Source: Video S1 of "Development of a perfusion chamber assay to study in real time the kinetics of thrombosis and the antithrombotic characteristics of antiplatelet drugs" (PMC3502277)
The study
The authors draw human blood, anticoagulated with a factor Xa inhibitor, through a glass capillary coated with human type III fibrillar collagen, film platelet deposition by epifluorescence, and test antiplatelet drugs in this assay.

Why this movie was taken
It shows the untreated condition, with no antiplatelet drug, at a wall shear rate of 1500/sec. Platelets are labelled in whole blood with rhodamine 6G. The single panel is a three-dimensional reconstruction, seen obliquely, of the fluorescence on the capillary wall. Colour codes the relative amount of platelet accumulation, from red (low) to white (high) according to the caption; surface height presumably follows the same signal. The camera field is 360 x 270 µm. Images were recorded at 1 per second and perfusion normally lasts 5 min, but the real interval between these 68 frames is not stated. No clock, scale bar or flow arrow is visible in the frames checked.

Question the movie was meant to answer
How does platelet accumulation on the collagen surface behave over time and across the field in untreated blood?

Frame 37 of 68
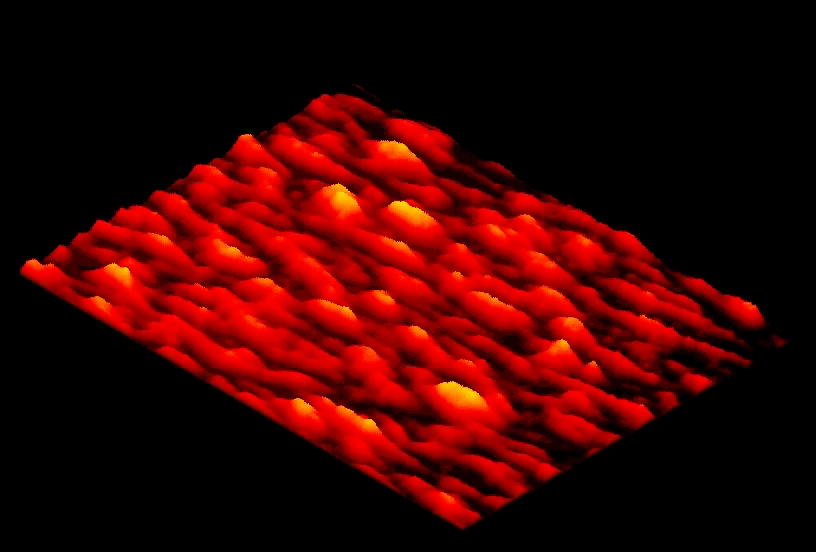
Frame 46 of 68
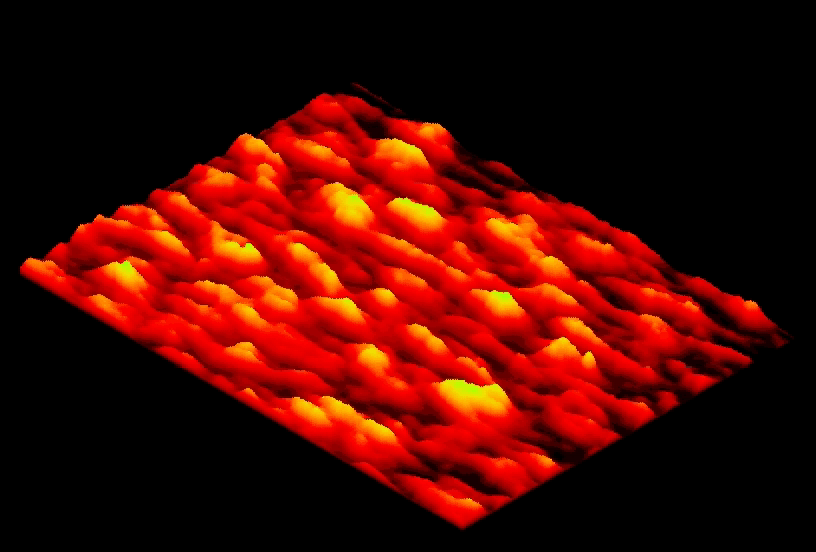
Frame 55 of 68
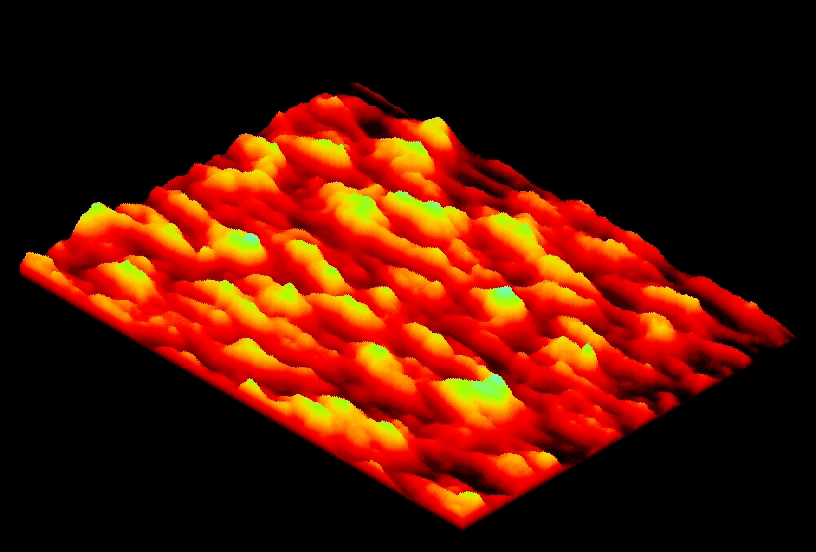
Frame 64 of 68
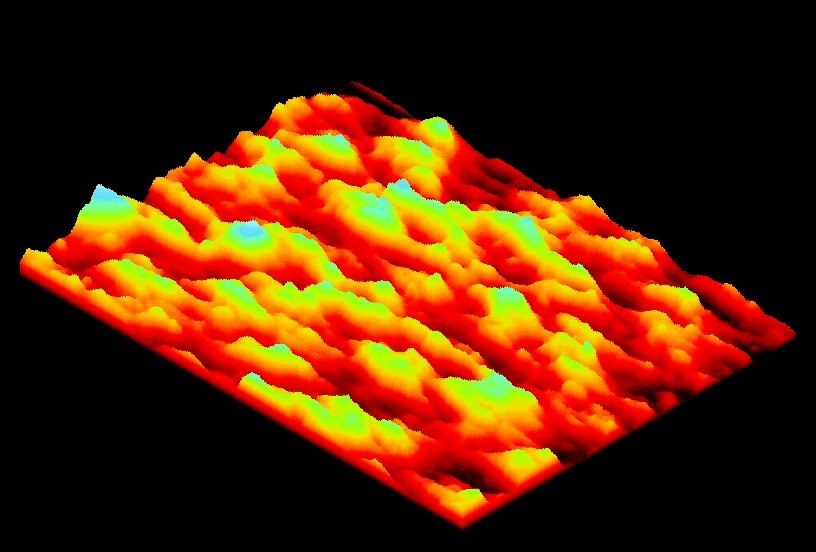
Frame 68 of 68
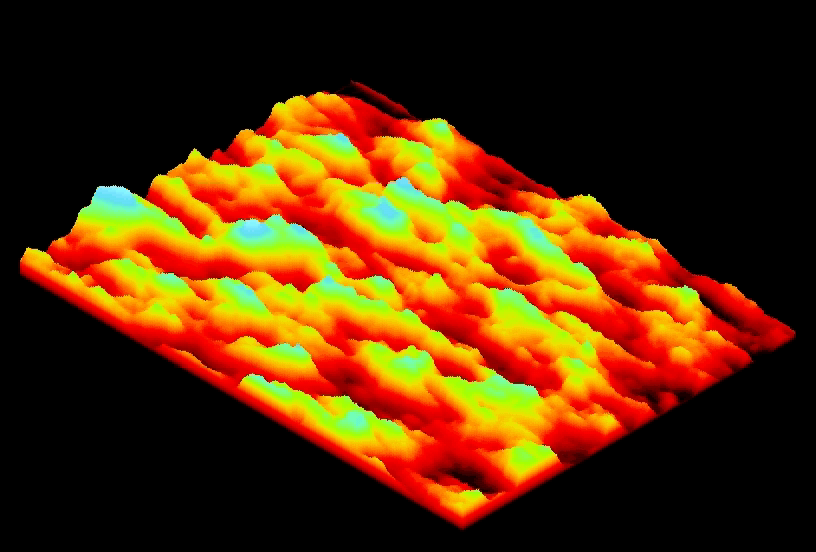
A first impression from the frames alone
The earliest dominant thrombus stops rising at its summit while a dim-end lobe overtakes it. Frames show a shoulder on the dim-end side by about frames 41-45, a second hump by frame 50, that hump as the highest point by about frames 54-58, then little further height while the body broadens. Overall signal was still rising, so a global limit does not explain the stall. Inference: drag sets a local height limit, the summit sheds or passes platelets rearward, or the thrombus remodels. A small satellite deposit beside it around frames 39-48 means merging may also contribute.

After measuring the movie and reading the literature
One tall clot stalls; its downstream flank overtakes
In one thrombus in untreated flowing blood, the first summit nearly stopped gaining signal while two new crests rose in turn on what is probably its downstream side, the first of them where a small neighbouring deposit had merged with it.

A growing platelet thrombus reshapes the flow that feeds it: its summit meets the fastest blood, its rear is sheltered. Did the thrombus that was tallest early in untreated blood really stop rising while a lobe took over?

Almost, in this one thrombus. I turned colour into a height index, calibrated it on the skyline and un-projected each frame onto the collagen plane. The old summit gained 0.060 units per frame in frames 22-36 and 0.009 in frames 44-66, while the field average sped up twofold. It slowed rather than stopped and never clearly lost signal. The lobe passed it at frames 46-48 and levelled off from about frame 56; a third crest then rose farther along. The colour scale is not the limit, because other thrombi went higher.

A separate small deposit lay close to the lobe's site from frame 20. The gap to the large thrombus filled by frames 32-36, and only then did that site speed up. Merging therefore contributed. The zone of fastest growth later moved on into nearly bare ground, so the satellite alone is not enough.

Is this general? The stall is not. Among the 12 tallest peaks chosen at frame 24 or 30, only 1 and 2 slowed to half or less. My earlier count of 8 of 12 came from choosing peaks late, a selection effect. The side of growth has better support. Flanks facing the dim end gained more in 6 of 6 intervals, and in 7 of 7 growth intervals in the two drug movies. Part of this may be stage drift. Removing the whole measured shift shrinks the bias, and it stays clear of zero in 5 of 6 intervals. Of the 12 tallest peaks at frame 38, 6 were overtaken only on the dim-end side and none only on the other; with a stricter margin too few remain to judge.

That the dim end is downstream is inferred from the drug movies. The cause is untested: drag, rolling of platelets and sheltered capture would look alike here. Labelling early and late platelets in two colours could separate them.

The source paper plots averages and follows no single thrombus; all five figures were viewed, but Figure S1 was unavailable. The nearest opened paper is a model in which growth away from the wall reaches equilibrium while the thrombus can extend along the flow. Other simulations favour upstream growth. What remains new is one observed case with three crests and a captured neighbour.

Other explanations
1. The lobe is wholly the independent satellite (about 15%). For: it predates the lobe at nearly the same site. Against: slow (0.46 to 0.96 in f20-36) until the bodies joined, then fastest; a third crest followed where signal had been 0.20-0.25 until f36.
2. Summit material moved rearward or was shed (about 15%). For: the crest runs towards the dim end; models include it. Against: the old site shows no clear loss. Balanced gain and loss not excluded.
3. Stage drift. As sole cause, under 10%: simulated 2 µm drift makes upstream flanks fall (-0.052), while in the main movie they rise, and the new crest is 24 µm away. As a contributor, likely: field correlation shifts +1.4 to +2.8 µm and valleys +0.9 to +1.8 µm per 6-8 frames, and correction removes roughly half or more of the flank bias.
4. Colour, clipping or occlusion artefact (about 5%): other peaks go higher, screen height agrees, result survives K 10-14.
5. Optical limit in thick deposits (about 10%): the adjacent lobe exceeds the stalled level; not formally excluded.
6. Regression to the mean: explains my first group count of slowing (8 of 12 selected at f38), because selection at f24 or f30 gives 1 and 2 of 12. It does not explain the new crests in the named thrombus.

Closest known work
Nearest: PMC4627739 (opened, passages). Same: a model in which an arterial thrombus grows away from the wall first, then reaches equilibrium in that direction and can extend along the flow. Left as new: one observed collagen-bound thrombus with three successive crests and capture of a neighbour. The model has one injury and no neighbours.
PMC6763557 (opened, passages): review of shear-gradient aggregation; platelets move downstream and stabilise in low shear. Same: favoured downstream growth. Differs: mainly stenoses.
PMC8827456 (opened, passages): simulation favours the upstream end of a reactive patch; mentions collective platelet motion downstream in experiments. Speaks partly against.
PMC10275038 (opened, passages): simulated growth and drag strongest upstream. Speaks against the flank side, for drag.
PMC4682839 (opened, passages): thrombi in a 2 x 0.2 mm capillary at 1800/s; shear above 8000/s in places along thrombus tops. No overtaking in the passages read.
PMC3788741 (opened, passages): stagnation zones on both sides of a thrombus. PMC8745592 (opened, passages): thrombus stability under inhibitors; different question.

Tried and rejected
Against my reading:
- Slowing of tall peaks as a group: 8 of 12 with selection at f38 and 7 of 12 at f42, but 1 of 12 at f24 and 2 of 12 at f30. Dropped as a general claim.
- Rank correlation of early height with later gain: null, n = 21, rho 0.01 and -0.14.
- Flank bias after full drift correction: smaller in all 6 intervals, and the last includes zero.
- Overtaking depends on settings: dim-end-only 0-8 of 12, other-side-only 0-1 of 12 across selection frame, margin and K; at a 30% margin no reliable side in the top 20.
- Lower-ranked peaks: dim-end-only 2 and 8, other-side-only 4 and 11, of 18 and 33.
- Window-maximum shift: median -4, mean -7 µm, opposite to the reading but running into window edges; replaced by a local-maximum test.
- Valleys and the field correlation both shift towards the dim end, so drift is not excluded.
Rejected artefacts: colour cap, height calibration, drift alone, loss at the old summit.

